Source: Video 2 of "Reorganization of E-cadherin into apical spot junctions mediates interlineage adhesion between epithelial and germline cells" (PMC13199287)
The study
The authors examine how the somatic follicle cells, an epithelium around each egg chamber, contact the germline inside it, which consists of nurse cells and an oocyte. They use fixed and live imaging, and knock down the adhesion protein E-cadherin (gene: shg) in one tissue or the other. Late in oogenesis, nurse cells transfer their cytoplasm into the oocyte ("dumping").

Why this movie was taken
To film this period live in a dissected egg chamber whose follicle cells express shg-RNAi and the membrane marker CD8::Tomato, both driven by TJ-GAL4 (label: tj>cd8tom;shgRNAi). A companion movie shows a control without the RNAi. Left: brightfield. Right: CD8::Tomato, marking follicle cell membranes, in grey. Chambers were chosen at stage 10B; time zero is the visible onset of dumping. The printed clock runs from 0 to 199 min over 200 frames, about 1 min apart. Scale bar 100 µm.

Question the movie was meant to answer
When E-cadherin is knocked down in follicle cells, how do the nurse cells, the oocyte and the surrounding follicle cells change over this period?

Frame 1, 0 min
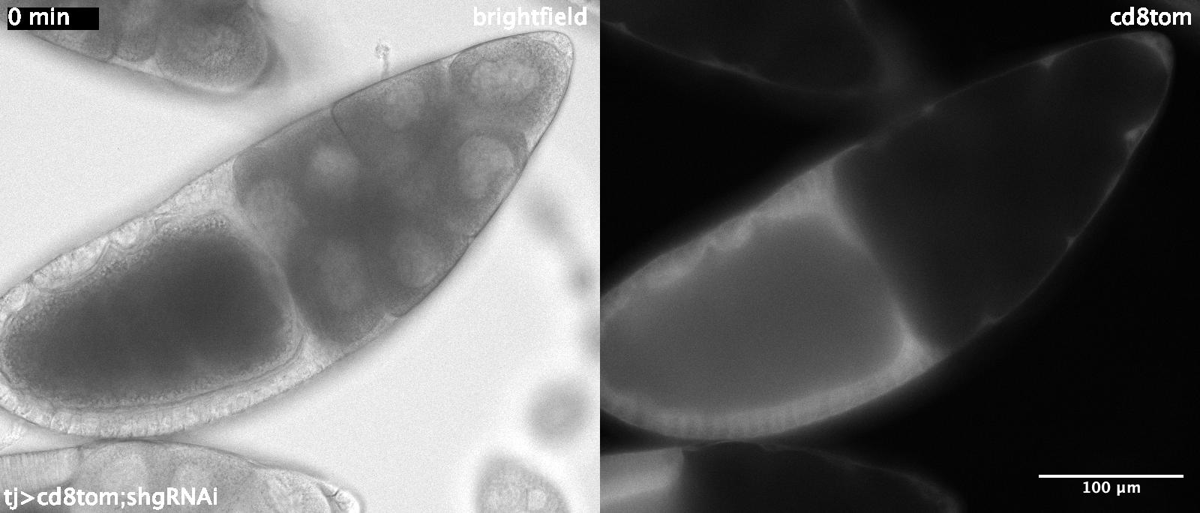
The germline here is a cyst of sister cells: 15 nurse cells supply one oocyte through cytoplasmic bridges called ring canals. The oocyte lies posteriorly, dark with yolk, while the nurse cells fill the anterior half or more of the chamber, their large pale nuclei reflecting the polyploidy that supports heavy RNA and protein synthesis. Follicle cells enclose both. CD8::Tomato shows them as a tall columnar layer over the oocyte, a very thin stretched layer over the nurse cells, and wedges of centripetal cells at the nurse cell–oocyte border. Tomato stands out along the border near both wedges but not midway, as expected if their leading edges have not met; in wild type these are about 18 µm apart just before dumping (PMC10112906). The diffuse signal over the oocyte is probably out-of-focus follicle cells plus yolk autofluorescence.

In normal dumping, nurse cells lose volume, driven first by pressure differences and then by actomyosin contraction, and the oocyte swells. Stretched follicle cells leave the surface and invade between the shrinking nurse cells until each is surrounded (PMC8228772). E-cadherin can link follicle cells to each other and to the germline, so depleting it in the follicle cells tests whether transfer and this envelopment need those contacts.

Transfer has barely begun: the nurse cells are still full and tightly covered. The follicle layer is already uneven, with folds and pockets along one flank of the oocyte. The control's matching flank starts smoother, so weakened adhesion may contribute, although one chamber of each cannot establish that.

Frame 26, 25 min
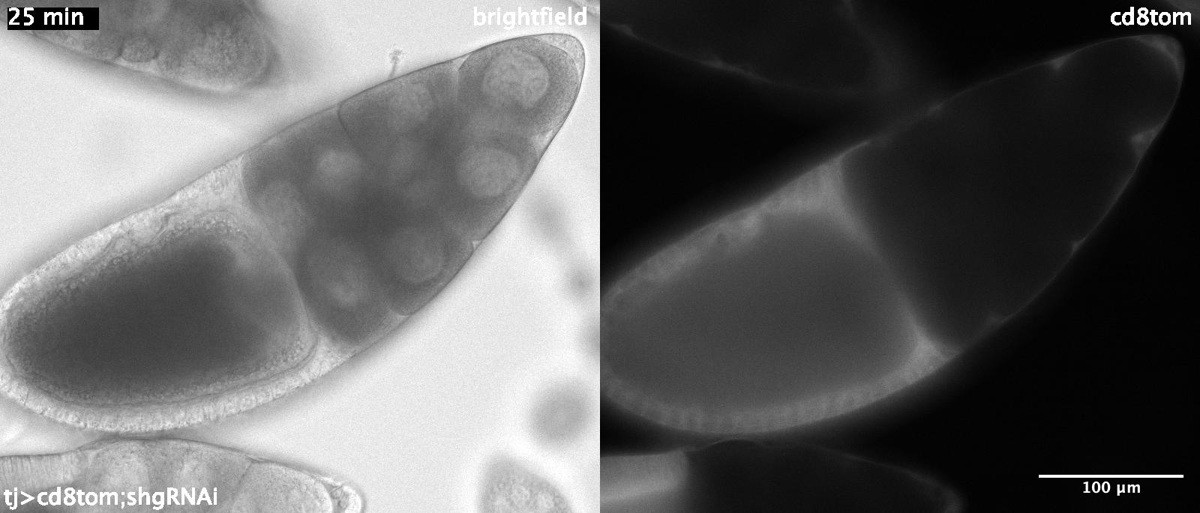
The nurse cells are beginning to pass cytoplasm into the oocyte, but only slightly, so knocking down E-cadherin in the follicle cells has not blocked the start of dumping. From about 8 min a pale patch appears inside the oocyte's anterior end, and by 25 min it has widened along the nurse cell border. This is probably yolk-poor cytoplasm arriving through the ring canals faster than it mixes with the yolk. The Tomato-channel haze also dims most there, supporting a yolk contribution to that signal, although bleaching may add to the overall fading.

The oocyte barely lengthens: its front border advances only about 3 µm beyond the drift of the whole chamber, and the chamber around the oocyte widens by about 5 µm. The pockets along its flank become shallower, perhaps as it presses against the epithelium; some indentations remain. The nurse cell cluster keeps its full length, with smooth outlines and a closely fitting stretched layer. That suits the early pressure-driven phase known from wild-type chambers, before strong contractions. The centripetal wedges show no clear inward advance, and no follicle cells have visibly detached.

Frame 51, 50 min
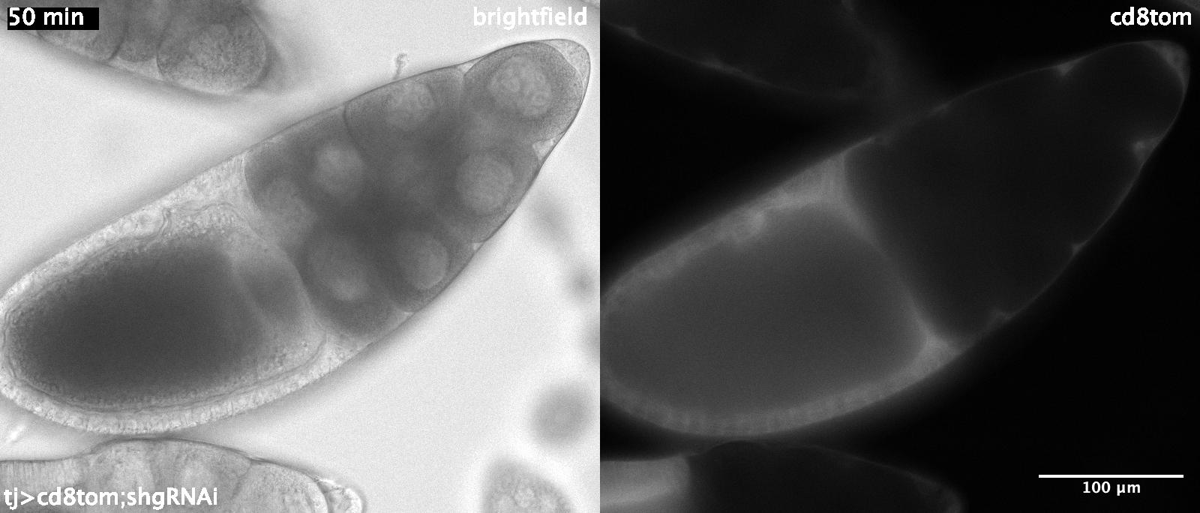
Cytoplasm transfer is still barely measurable, but the oocyte's anterior end now appears to be stirred as well as filled. The yolk-poor zone repeatedly changes shape, and by 50 min a grey patch sits against the nurse cell border, separated from the dense yolk by a paler band. The patch could be newly delivered nurse cell cytoplasm, whose tone it matches, or yolk swept forward by ooplasmic streaming, so the pale region should not be read as purely incoming cytoplasm. In wild-type oocytes, kinesin- and microtubule-driven streaming mixes the contents during dumping, and blocking it leaves them stratified (PMC2034408).

The nurse cells still hold about 95% of their starting outline area, whereas those of the companion control have shrunk to roughly three quarters by this time. The anterior ones look rounder, with slightly deeper clefts between them and a clearer pale space at the tip. This may be the first sign of volume loss or rising cortical tension. CD8::Tomato-marked stretched cells still follow their outlines. Folds persist along the oocyte's flank, and the centripetal wedges have not clearly advanced.

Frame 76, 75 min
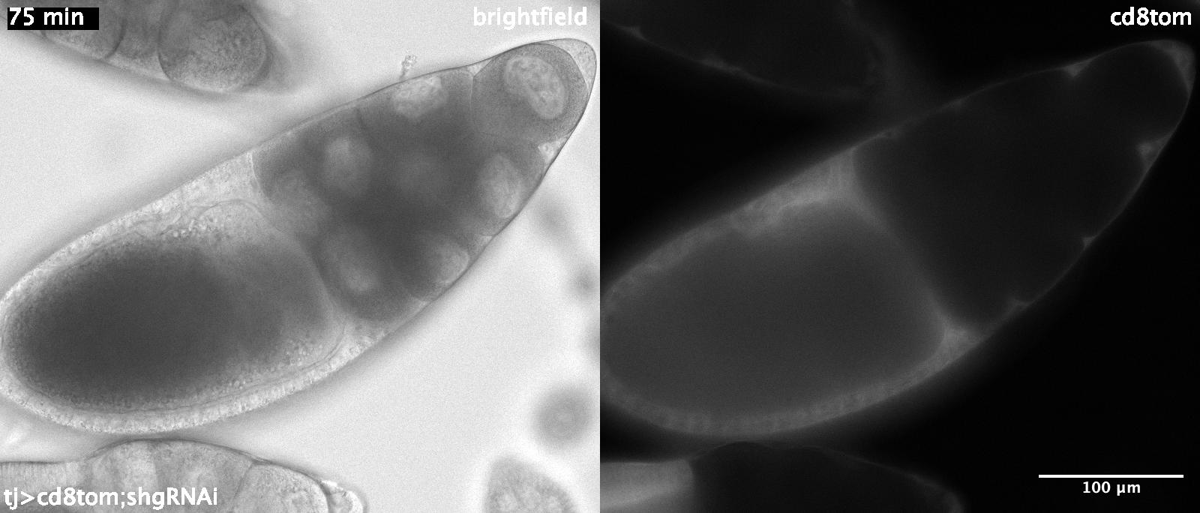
The nurse cells are still feeding the oocyte, but slowly. The border between them has moved anteriorly by roughly 10 µm and the oocyte's front end has filled out, while about 90% of the nurse cells' starting outline area remains. In the companion control, that area has already fallen to about half by this time, so transfer lags here, although one chamber of each, timed from a judged onset, cannot assign the lag to the knockdown.

Inside the oocyte, the pale band breaks up by about 60 min and gives way to a graded grey zone merging with the yolk. Delivered cytoplasm and yolk are therefore mixing, probably by streaming.

The nurse cell nuclei become less round: the one at the tip elongates, and those along the flanks press closer to the cell surface. Actin cables, which in wild type hold nuclei away from ring canals, may be displacing them as cytoplasm drains, but rotation or cortical tension could contribute.

CD8::Tomato still outlines a closely fitting stretched layer. The centripetal wedges have shifted with the border without clearly growing inward.

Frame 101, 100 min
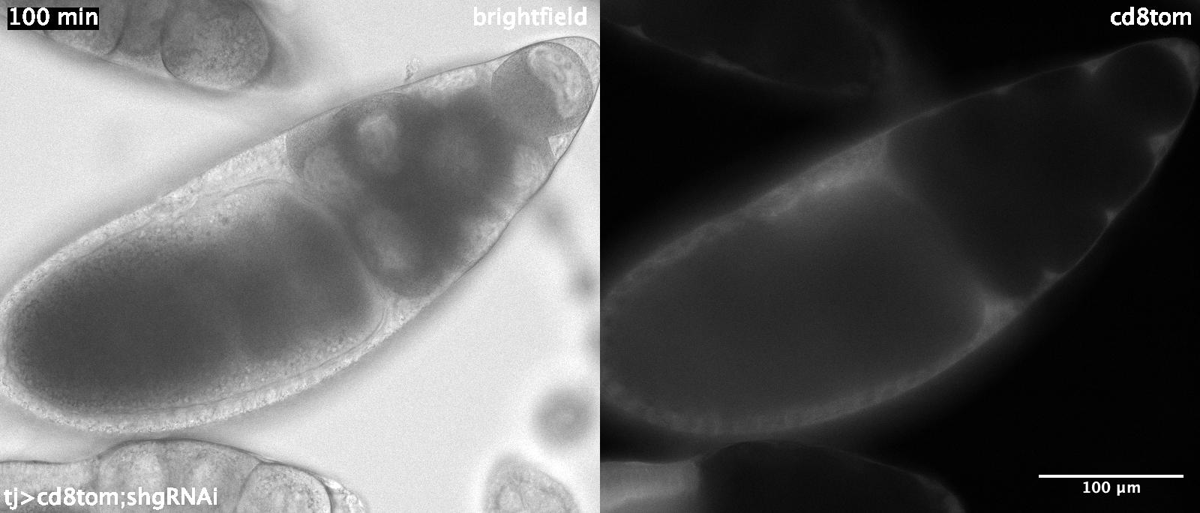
The nurse cells are now emptying faster. Their border with the oocyte moves anteriorly by roughly 30 µm, about three times the shift of the previous interval, and the nurse cell cluster shortens as the oocyte lengthens. This acceleration could mark the start of actomyosin-driven contraction, although no contractile waves are visible to confirm it. About three quarters of the starting nurse cell outline area remains at 100 min, so transfer is still incomplete.

As cytoplasm drains, the nuclei take up more of each cell. The tip nucleus is pressed against the anterior surface with its cell's dark cytoplasm behind it, while one beside the oocyte is drawn out along the border. Displacement away from ring canals by actin cables remains a plausible explanation. In the oocyte, yolk now reaches almost to the anterior border, as expected from continued mixing.

CD8::Tomato-marked stretched cells fill deepening clefts at the cluster's surface without visible tearing, but send no marked membrane between the nurse cells. In the companion control, thin Tomato lines run between nurse cells by 80–90 min, as stretched cells invade the cluster. The less-emptied state here could explain that difference so far. The centripetal wedges travel with the border but show no clear inward closure.

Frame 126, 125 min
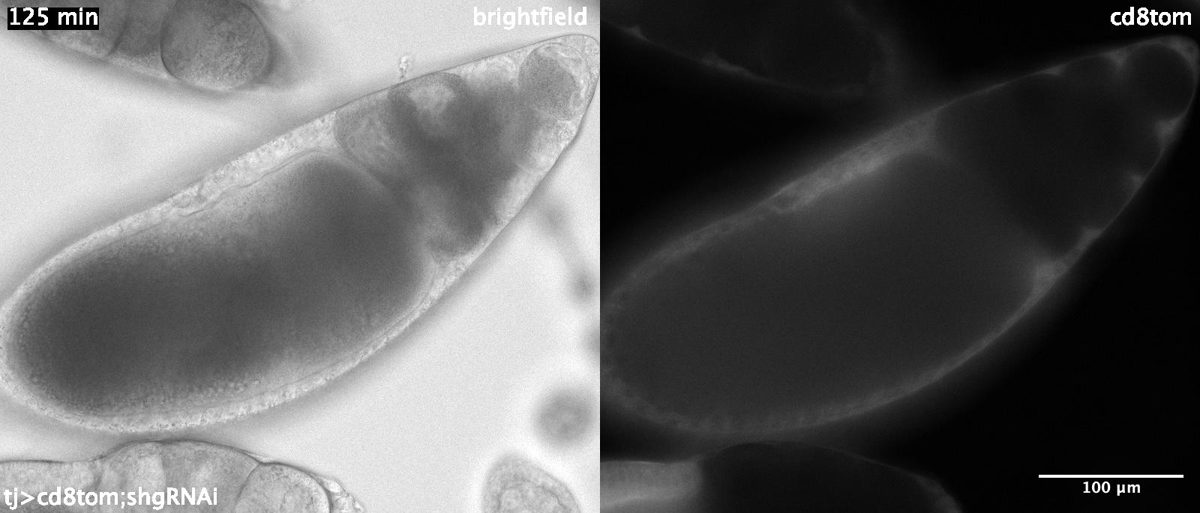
The nurse cells are now draining fastest so far. The oocyte's front border advances steadily by roughly 45 µm, about half as far again as in the previous interval, and the nurse cell cluster shortens by about a fifth. The later, contraction-driven phase would explain this acceleration, but no contractile wave is resolved. E-cadherin depletion in the follicle cells has therefore not prevented strong emptying, although just over half the starting nurse cell outline area remains at 125 min.

The nurse cells' cytoplasm shrinks around nuclei that cannot leave through the ring canals. One flank nucleus becomes wedge-shaped against the cell surface, and another beside the oocyte nearly fills its small, pale cell. The oocyte now looks almost uniformly dark, so incoming cytoplasm is mixing well with yolk.

CD8::Tomato-marked follicle cells thicken at the clefts and around the smaller, rounder tip cell, yet stay at the cluster's surface: no marked membrane runs between the central nurse cells. The centripetal wedges remain peripheral, moving with the border rather than closing inward. Over the oocyte, the follicle layer behind the front corner thickens and a fold deepens from about 108 min. The control thickens at the matching place, so this is probably mainly normal dorsal patterning, with the fold perhaps an added buckle.

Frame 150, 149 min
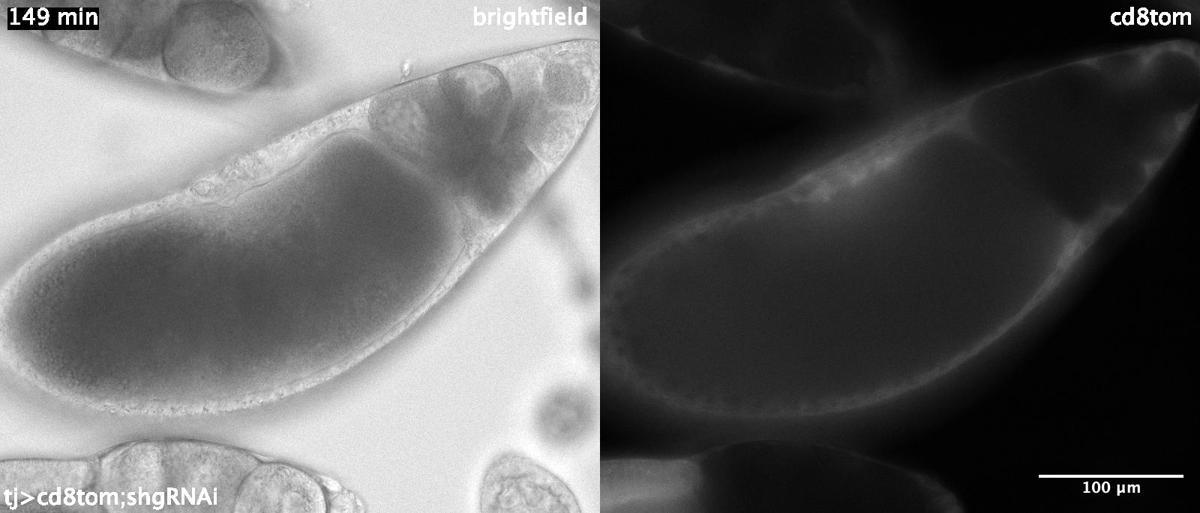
The nurse cells are still emptying into the oocyte, but more slowly. Their border moves anteriorly by roughly 20–25 µm, about half the previous shift, and the cluster still caps the oocyte at 149 min. The driving pressure or contraction may be waning, or the remaining cytoplasm may be harder to move. The tip cell shrinks and pales, and the remaining dark cytoplasm forms a star-shaped mass between large nuclei crowded near the surface, as expected if nuclei stay behind while cytoplasm drains.

The stretched follicle cells fail to invade this mass. CD8::Tomato brightens broadly around the tip cell and the drained cells along the flank, but no lines pass between the central nurse cells. The control, when its nurse cells had shrunk to a similar fraction of their starting area at about 90 min, already showed a network of Tomato lines between them. Slower emptying alone therefore does not explain the difference; E-cadherin may help stretched cells crawl between nurse cells. The centripetal wedges show no closure across the middle of the border.

Over the oocyte, the fold becomes a broad, thickened patch of follicle cells, and the oocyte beneath turns concave, bulging between the patch and the nurse cells. The control also thickens and indents here, so normal dorsal thickening is the likelier base, but its oocyte lacks so prominent a shoulder.

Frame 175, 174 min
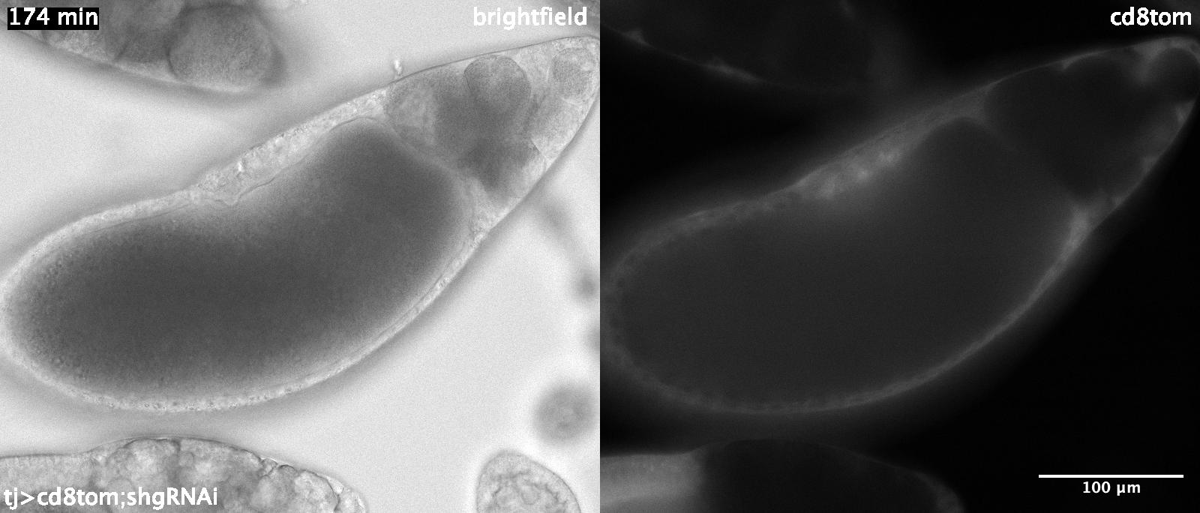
Transfer into the oocyte slows further before the nurse cells are empty. The border advances only about 12 µm, the nurse cell outline area falls by about a tenth, and a dark mass of cytoplasm remains at 174 min. In wild type, little cytoplasm remains once dumping ends; the control was clearer than this by 119 min, so emptying here looks delayed and incomplete. Weak late contraction, nuclei obstructing ring canals or decline in culture could each explain it.

The wedge-shaped nucleus on the flank fades from about 160 min and is lost from view by 168 min, leaving its rounded cell evenly dark. Its envelope may be breaking down, as nurse cell nuclei normally do around the end of dumping, or it may have turned out of focus. The nucleus beside the oocyte stays distinct.

The remaining cytoplasm pulls slightly inward from the flank, and pale follicle tissue fills the widening space. CD8::Tomato brightens at the wedge beside the oocyte's front corner, but still outlines the nurse cell mass only from outside, without lines between the central cells or across the middle of the border.

The thickened follicle patch persists with a sharper notch at its posterior end, and the oocyte's shoulder bulges further beside it, perhaps because the epithelium constrains the oocyte unevenly.

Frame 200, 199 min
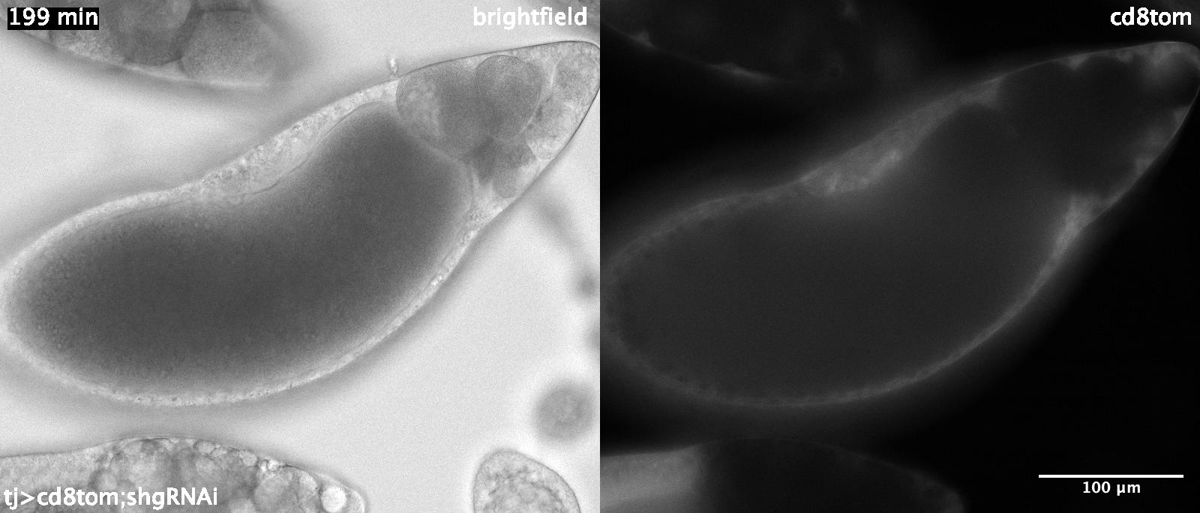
Transfer has almost stopped, leaving some nurse cells partly full. The nurse cell outline area falls by only about 5%, to roughly a third of its starting value. The star-shaped mass resolves into separate rounded nurse cells, evenly dark, while a nucleus stays obvious only in the cell beside the oocyte. Rounding probably reflects cortical tension in cells that no longer drain well; early degeneration or decline in culture is also possible.

The stretched follicle cells have not enveloped these cells. CD8::Tomato is bright in the surface clefts, around the tip and in the thickened wedge beside the oocyte's front corner, but absent from the contacts between the rounded central nurse cells and from the middle of the border. By 119 min the control's nurse cells were each outlined by Tomato, and a Tomato line ran along most of the border. The follicle cells here thus gather at the edges instead of invading.

On the opposite flank, the notch noted at 174 min smooths into a broad curve, although focus also shifts at the end; the thickened patch and oocyte concavity persist.

Follicle cell E-cadherin knockdown therefore permits substantial, slow dumping, but envelopment of the nurse cells fails and emptying is incomplete at 199 min. Whether poor envelopment slows emptying, or both follow separately from lost adhesion, this movie cannot tell.

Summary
Fifteen nurse cells supply the oocyte through ring canals, while follicle cells must reshape around both as volume moves from one to the other. Here, with E-cadherin knocked down in the follicle cells, transfer began slowly: a yolk-poor zone appeared at the oocyte's front from about 8 min and was mixing with yolk by 60-75 min, yet the nurse cells kept about 95% of their outline area at 50 min. Emptying sped up after 75 min and was fastest at 100-125 min, consistent with a contraction-driven phase, though no contractile waves were resolved. It then slowed and almost stopped after 174 min. By 199 min the nurse cell cluster was about half its starting length and the oocyte over half again as long, but rounded, dark nurse cells remained. CD8::Tomato-marked stretched cells followed the cluster's surface and filled its clefts without tearing, but never sent membrane between the central nurse cells. The centripetal wedges moved with the border without visible closure across its middle. From about 125 min a flank of the oocyte turned concave beneath a thickened follicle patch.

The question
Nurse cells can pass most of their cytoplasm to the oocyte when E-cadherin is knocked down in follicle cells (0, 100 and 149 min), but the follicle cells fail to envelop them (149-199 min). In the companion control, Tomato lines appear between nurse cells from about 80-90 min and outline each by 119 min; at a similar degree of emptying, none appear among the central cells here. Dumping is also slower: the control's nurse cell area falls below half by 80 min, here only after 125 min, and about a fifth of the starting cytoplasmic darkness remains at 199 min against a tenth in the control at 119 min. Stretched cells therefore probably need E-cadherin to move between nurse cells. One chamber of each, a judged time zero, no knockdown measurement and one focal plane limit that conclusion. Culture decline could add to the late stall.

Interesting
Envelopment fails while much of the dumping succeeds, so the two can be partly separated. In wild type, stretched cells invade between nurse cells as these empty and later help kill and clear them (PMC8228772). I am confident that Tomato stays outside the central cells, less sure that poor envelopment slows emptying. Restoring E-cadherin only in stretched cells, while measuring nurse cell volumes, would test this.

The oocyte bends beneath a thickened follicle patch (125-199 min). The control thickens at the matching place, beside what looks like its oocyte nucleus, so this is probably normal dorsal thickening, but the prominent shoulder is not seen there. Weakened epithelial constraint may exaggerate the bend. Cutting the patch with a laser in both genotypes would test this.

Yolk-poor cytoplasm pools at the oocyte's front (25-50 min), then disperses. Blocking streaming leaves oocytes stratified (PMC2034408), so mixing may lag until streaming strengthens. I am fairly sure of the pooling, less of its origin. Photoconverting nurse cell cytoplasm and tracking yolk granules, with and without kinesin inhibition, would test this.

